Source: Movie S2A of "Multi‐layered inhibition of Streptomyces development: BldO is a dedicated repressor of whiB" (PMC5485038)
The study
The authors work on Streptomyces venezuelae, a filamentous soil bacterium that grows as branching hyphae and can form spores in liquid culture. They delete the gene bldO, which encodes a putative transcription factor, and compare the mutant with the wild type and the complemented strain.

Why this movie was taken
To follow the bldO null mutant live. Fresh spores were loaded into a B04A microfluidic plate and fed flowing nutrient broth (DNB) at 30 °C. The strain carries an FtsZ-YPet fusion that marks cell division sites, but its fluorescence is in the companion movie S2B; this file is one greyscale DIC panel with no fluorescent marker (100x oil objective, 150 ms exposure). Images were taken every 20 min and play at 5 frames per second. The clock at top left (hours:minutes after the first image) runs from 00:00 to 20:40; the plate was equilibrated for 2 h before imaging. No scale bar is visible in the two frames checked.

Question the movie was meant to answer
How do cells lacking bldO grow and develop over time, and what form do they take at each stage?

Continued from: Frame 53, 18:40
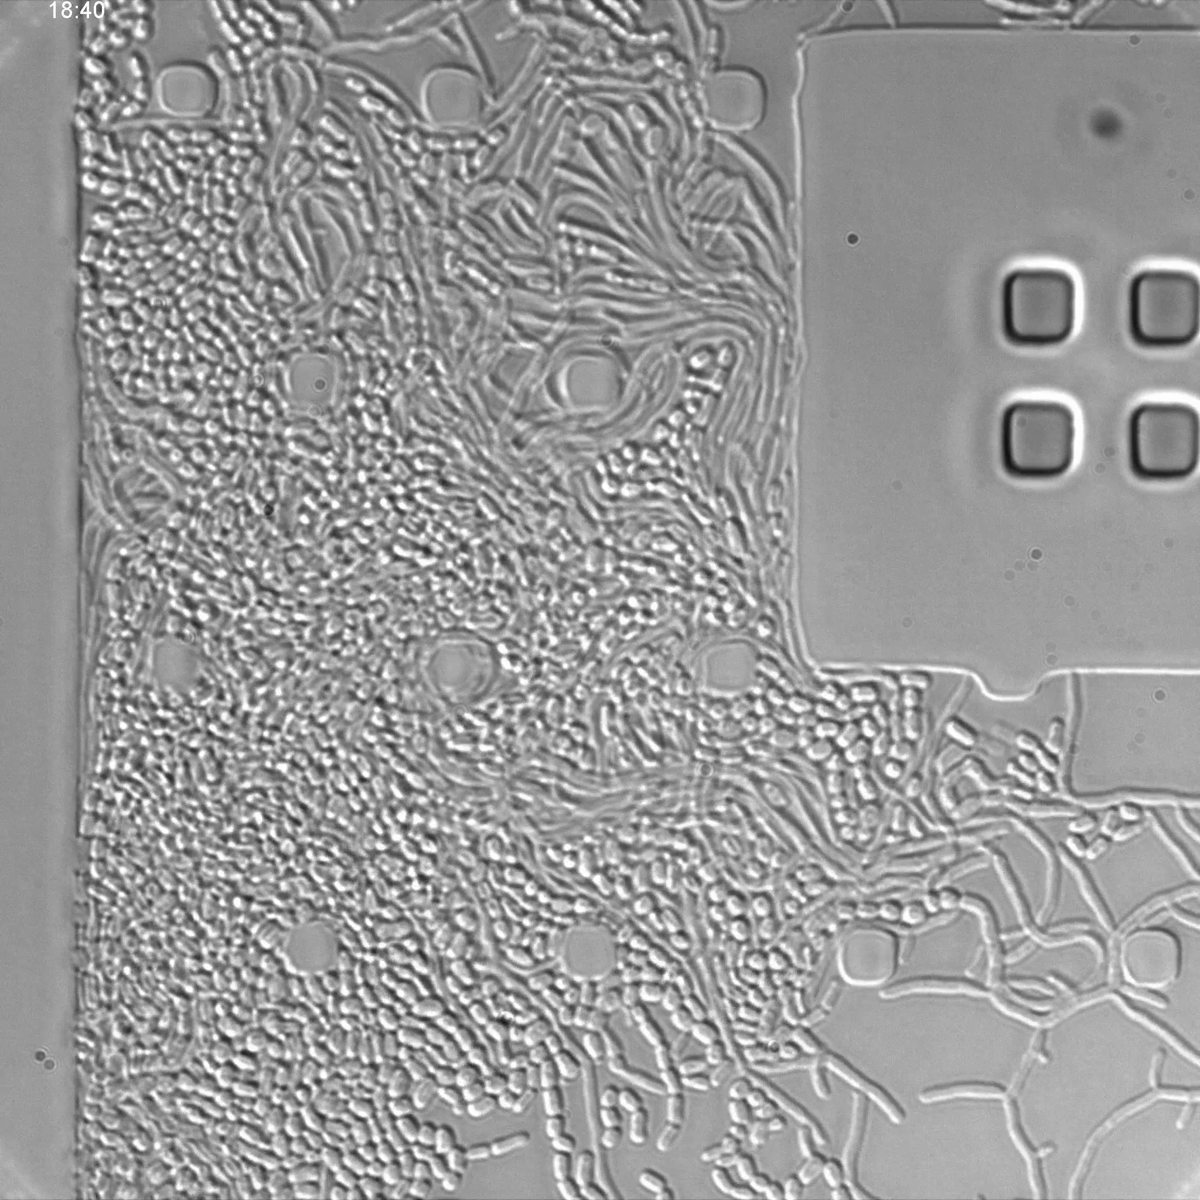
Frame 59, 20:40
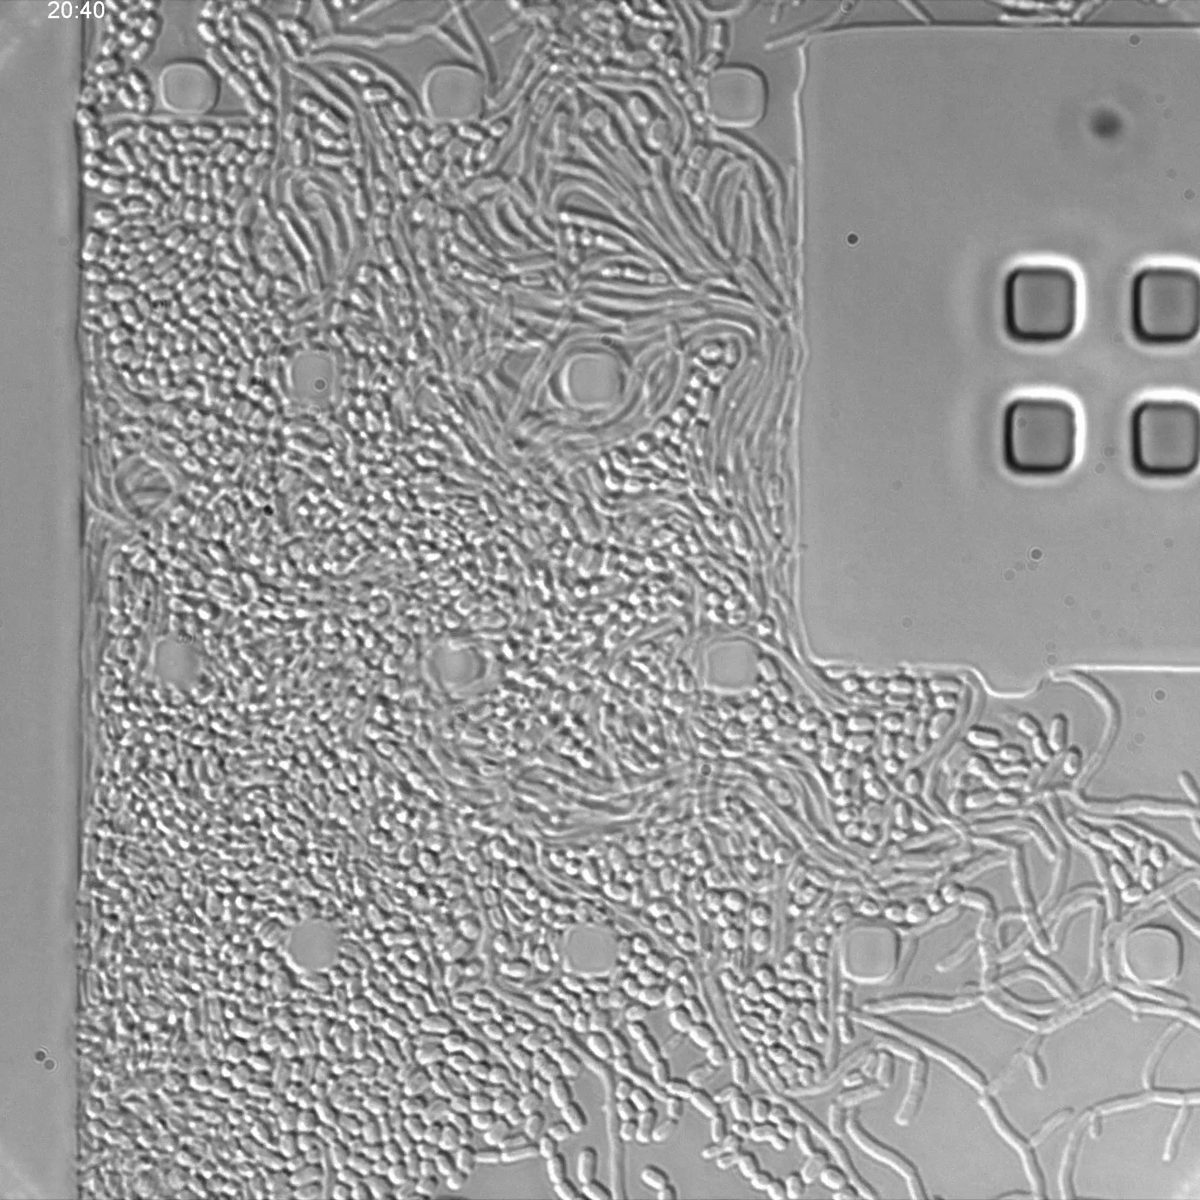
The bldO mutant ends the movie still mixed in form, with spore-like cells dominating its older areas and some polar growth persisting among them. Below the outer pillar, loose short pieces pack into a compact group of ovoids by 20:00, and short cells near the neighbouring pillar multiply, consistent with further septation and separation. Already rounded chains change little, as expected once division is complete.

Some tips still advance. Two hyphae meeting the inner chamber wall turn along it, and one bows as it lengthens, probably buckling against the obstacle. Outer side branches also lengthen. Yet the companion FtsZ-YPet movie shows ladders along most of the outer network by 20:40, including the bowing hypha, so these smooth hyphae are probably dividing too. One segment linking outer branches fades to a ghost from about 20:00, probably by lysis, and some pale, angular fragments below the pillar may be dying compartments.

Over the whole movie, loss of BldO leaves germination, tip growth and branching intact, yet hyphae divide into spore-like cells in flowing rich medium. The paper's wild-type movie stays largely filamentous for 27 h, so this is precocious. Other work attributes it to early *whiB* expression, which lets WhiA and WhiB start sporulation septation [PMC6428758]; this movie shows no gene activity. The inner-wall bundle remains largely smooth, and no spore-like cell clearly germinates.

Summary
*Streptomyces venezuelae* grows by adding wall at hyphal tips, multiplies tips by branching, then divides hyphae into spores. The bldO mutant passes through all these forms, and reaches the last one early. Its ovoid spores begin extending germ tubes at about 00:40. Hyphae lengthen through 03:40, and from 04:00 branching builds a mycelium of several dozen tips by 06:20. Between 07:20 and 08:20 open-chamber tips slow while, in the companion FtsZ-YPet movie (S2B), FtsZ assembles ladders in many hyphae. Shape follows: one hypha kinks at about 09:00, is beaded by 09:40, and by 11:20 chains of rods and ovoids fill much of the older colony. To 20:40 conversion moves outward hypha by hypha, and the pieces become shorter and rounder. Some compartments lyse, one long hypha between 14:00 and 14:20. Some margin tips keep growing, so the colony ends mixed in form. Other work shows that BldO represses a single developmental gene, *whiB*, and that constitutive *whiB* alone causes the same early sporulation [PMC6428758].

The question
The movie answers the descriptive question clearly for this colony. Cells lacking bldO are ovoid spores at 00:00, germ tubes by 01:40, smooth branched hyphae at 06:20, segmented chains beside smooth hyphae at 11:20, and mostly packed ovoids at 16:40 and 20:40, with smooth hyphae at the edge. BldO is therefore not required for germination, polar growth, branching or division into spore-like cells. The controls supply the rest. The wild-type colony stays largely filamentous through 27:00, with mainly single FtsZ rings and local ladders from about 16:00. The complemented colony is still mostly filamentous at 20:40, with local spore chains clear by about 17:40. A *whiB*-overexpressing colony fills with spore-like cells by 09:40. Some spores in the control movies germinate several hours later, so clock times are not strictly matched, but the difference in extent is large. BldO thus holds back sporulation during vegetative growth. DIC cannot confirm thick spore walls or dormancy.

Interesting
1. Commitment is local and ends growth. At 08:20 to 09:00 a laddered hypha stops lengthening while the hypha touching its end grows on. Elsewhere in *S. venezuelae*, sporogenic hyphae stop extending as Z-rings form [PMC4852455]. With BldO gone, something else must still set each hypha's timing. I am confident of the asynchrony, not its cause. A *whiB* or WhiA-target reporter, tracked with hyphal age, would test this; varying flow would test local nutrient depletion.

2. Spore-like cells do not clearly germinate by 20:40, although the loaded spores germinated soon after imaging began. They may be immature, dormant or inhibited by crowding. Confidence is moderate, because packing could hide short germ tubes. Harvesting, diluting and replating them, with heat-resistance tests and electron microscopy, would separate these.

3. Hyphae kink before they bead, but the kinks are not the start of division. In S2B closely spaced rings are already present at 08:20 in the hypha that kinks at 09:00. The first septa to split probably act as hinges within an existing ladder. Confidence is high for the order, lower for the mechanics, since crowding also bends hyphae; a membrane dye with faster imaging would test it.

